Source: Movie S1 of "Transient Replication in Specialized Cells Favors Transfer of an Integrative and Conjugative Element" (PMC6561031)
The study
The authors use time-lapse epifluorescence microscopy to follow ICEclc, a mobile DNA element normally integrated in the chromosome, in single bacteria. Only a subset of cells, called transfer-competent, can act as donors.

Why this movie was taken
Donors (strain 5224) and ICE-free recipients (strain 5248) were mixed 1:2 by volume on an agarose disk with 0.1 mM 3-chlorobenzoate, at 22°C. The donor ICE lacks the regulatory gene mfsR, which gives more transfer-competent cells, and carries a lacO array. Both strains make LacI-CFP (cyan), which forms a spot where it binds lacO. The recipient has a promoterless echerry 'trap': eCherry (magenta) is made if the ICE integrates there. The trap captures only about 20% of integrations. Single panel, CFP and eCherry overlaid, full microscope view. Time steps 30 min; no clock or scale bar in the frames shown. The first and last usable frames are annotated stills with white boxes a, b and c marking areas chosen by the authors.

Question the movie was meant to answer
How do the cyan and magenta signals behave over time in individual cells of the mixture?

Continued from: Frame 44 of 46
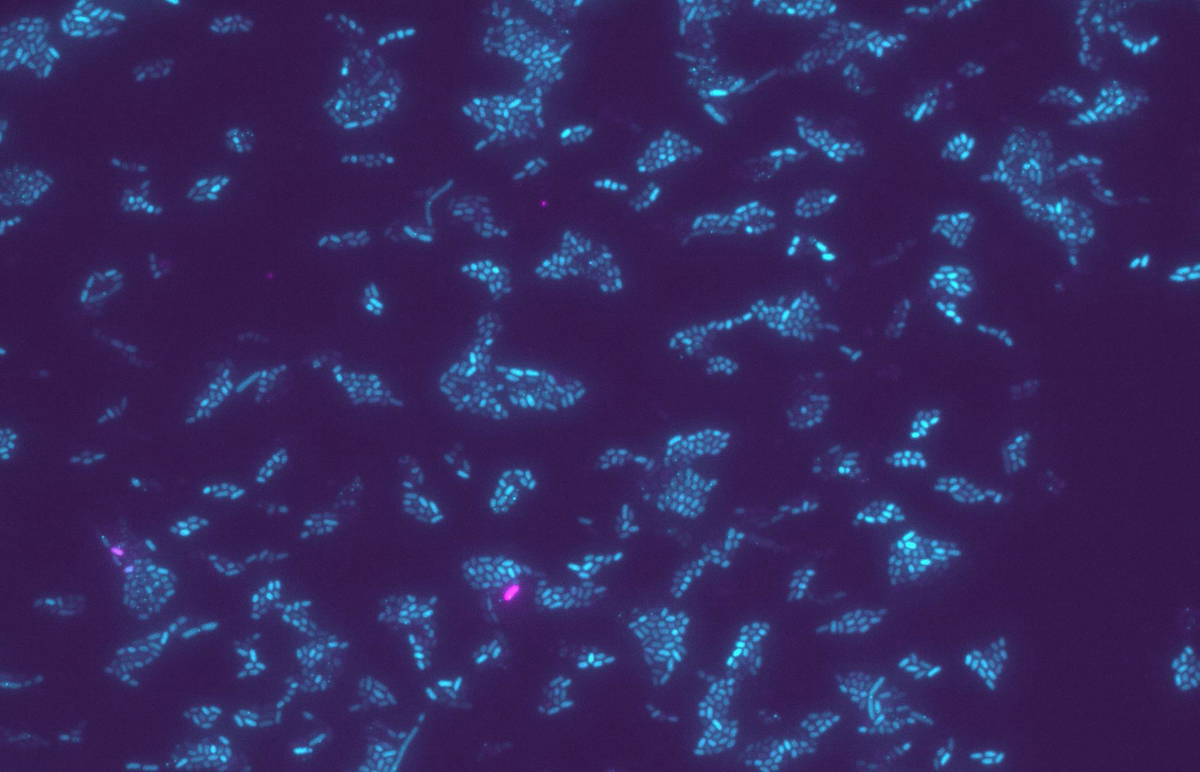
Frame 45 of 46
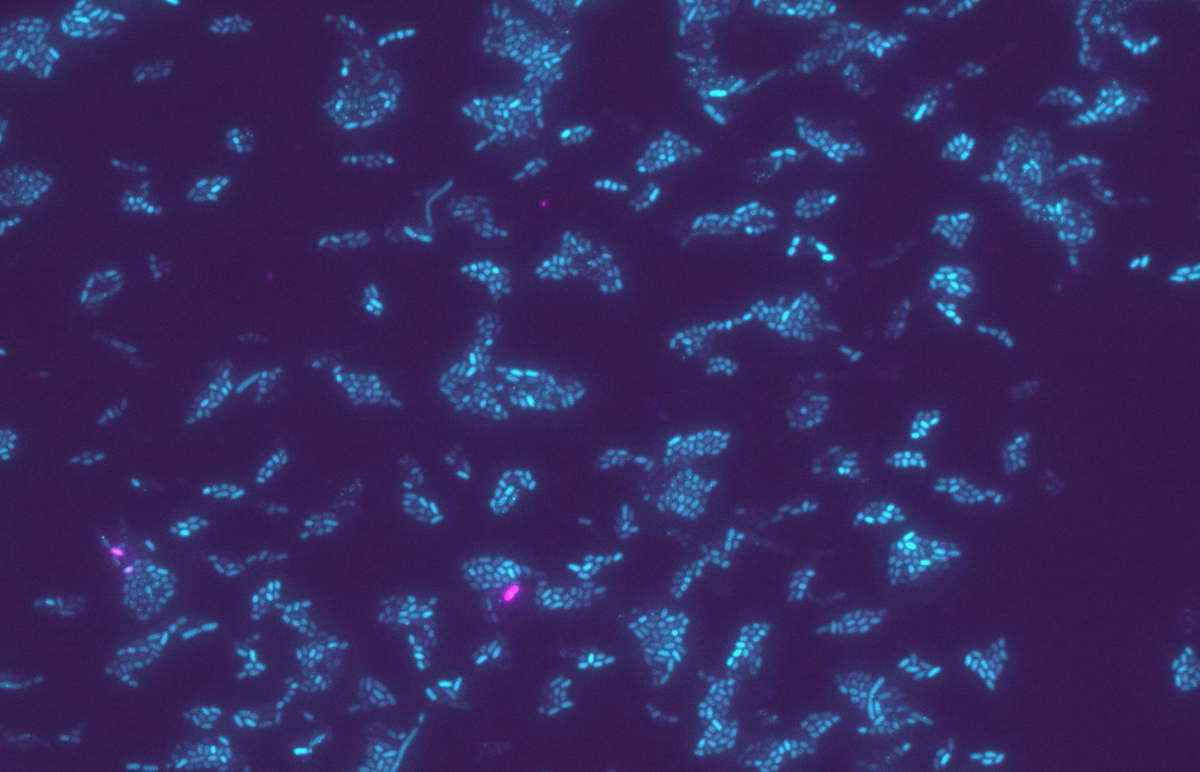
The recipients that report ICEclc integration keep expressing the trap over this half hour. The b cell stays strongly filled with eCherry. Both cells at the edge of the lower-left colony become clearly brighter, the later one about twofold, so they are still building reporter rather than merely persisting. This supports reading the pair as real expression rather than drifting material. The isolated eCherry specks also persist, but they have not grown into cells, so they are probably debris.

The surrounding bacteria show no clear division, and LacI-CFP still creeps up by about its usual step. Foci look slightly crisper in a few donor groups, such as the triangular colony above centre, but this is within the usual focus flicker and does not show ICE copying.

Only about three cells in this large mixture report integration. Since the trap captures about 20% of integrations, other recipients may carry the ICE without eCherry, so this is a minimum, not a transfer rate.

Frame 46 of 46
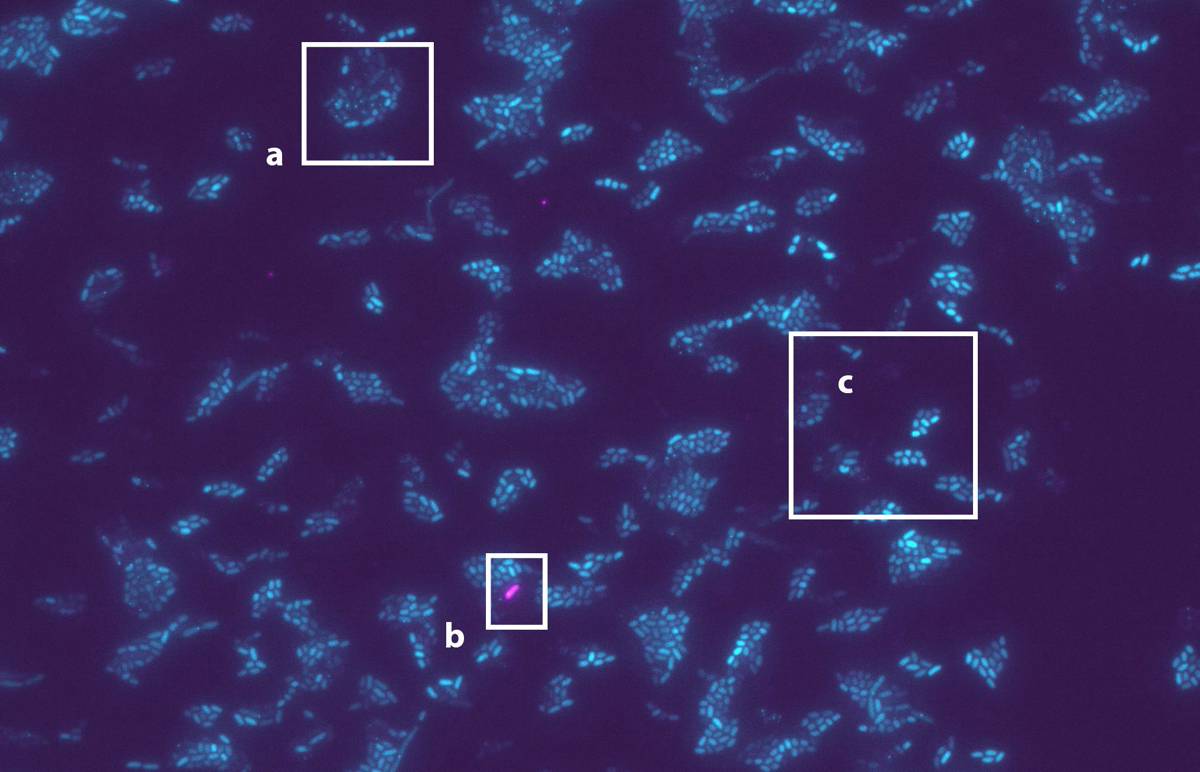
This closing still returns to an earlier moment, 18.5 h into the time course: apart from its boxes it is the same image as frame 39 and the opening still. The bacteria have therefore not changed in half an hour. The missing eCherry pair at the lower-left colony and the slimmer b cell simply belong to the time after the b cell filled with eCherry and before the pair appeared.

The boxes mark three behaviours. In a, donors hold LacI-CFP foci, mostly one per small cell; their number had risen from about two to about ten as the donors divided. In b, the recipient gained a polar LacI-CFP focus, then built eCherry in place about 5 h later, so ICEclc probably entered and integrated at its trap; a dim cell with a focus, its probable donor, still touches it. In c, a small group grew from a bright donor early on, and a separate dim pair of foci persists; no cell there reports integration, and silent recipients could still carry the ICE.

Overall, the movie supports rare, late trap integration in mostly arrested recipients beside dividing, lengthening or lysing donors. Arrival of ICE DNA is inferred once, from the new focus in b, while excision, copying and DNA passage remain unseen.

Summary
In this system, a donor can excise ICEclc, copy it and pass it to a contacting recipient, as known from other work. LacI-CFP foci mark ICE DNA, and eCherry reports integration at the recipient's trap. Times count from frame 2; frames 1 and 46 are annotated copies of frame 39 (18.5 h).

Throughout, most focus-free microcolonies kept their outlines while diffuse LacI-CFP rose at a nearly steady pace, so protein probably accumulated with little division to dilute it. Some donors behaved differently. In area a, focus-carrying cells rose from about two to about ten by 9 h, by division; a few other focus-carrying cells grew long, and a few cells vanished within 30 min, probably by lysis. Elsewhere foci faded and returned without coordinated change, best explained by focus, DNA depth and masking. Brief eCherry patches were probably drifting material.

At 10 h, a rod in area b that had only diffuse LacI-CFP gained a polar focus beside a dim focus-carrying cell. From about 15 h, the same rod filled with eCherry. From 19 h, two more cells at a second site did so, 1.5 h apart.

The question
The movie answers much of it. LacI-CFP foci persist in donors and increase where donors divide (area a, frames 2, 14, 20), mostly one per small cell; copies within a cell cannot be counted, so ICE multiplication and transfer competence cannot be judged. Diffuse LacI-CFP rises unevenly among cells (frames 14, 26, 44). In one recipient the signals come in order: diffuse LacI-CFP, a new focus (frame 22), then eCherry (frames 32–45). The best reading is ICE entry, then integration at the trap, with about 5 h between focus and visible reporter. The dim cell touching that pole is the probable donor, but DNA passage was not seen. Two cells at the lower-left colony (from frames 40 and 43) probably integrated too. About three cells is a minimum, since the trap misses most integrations.

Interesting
1. Some cells that carry a focus lengthen from about 5 h, as in the upper central chain and a lower-right colony, and a few cells among or near likely donors vanish. Malformation and lysis are known in donors without *mfsR* and depend on the ICE genes *parA-shi* (PMC4063739). I am sure of the lengthening, fairly sure of the losses, unsure of the cause. Phase contrast with a lysis dye, comparing donors with and without *parA-shi*, would test it.

2. Neighbouring cells keep different LacI-CFP levels for hours. This is clear, but could reflect metabolism, expression, or strain and lacO binding. A strain-specific tag plus a second constitutive reporter would tell, and would show whether LacI-CFP level limits focus detection.

3. In b, about 5 h separate the new focus from visible eCherry. With one clear case, the share due to integration itself, rather than to making eCherry in nearly arrested cells, is a guess. Timing many recipients from new focus to eCherry, with an inducible eCherry control for maturation, would separate these. Recipients that gain a lasting focus but no eCherry would also estimate how many integrations the trap misses.

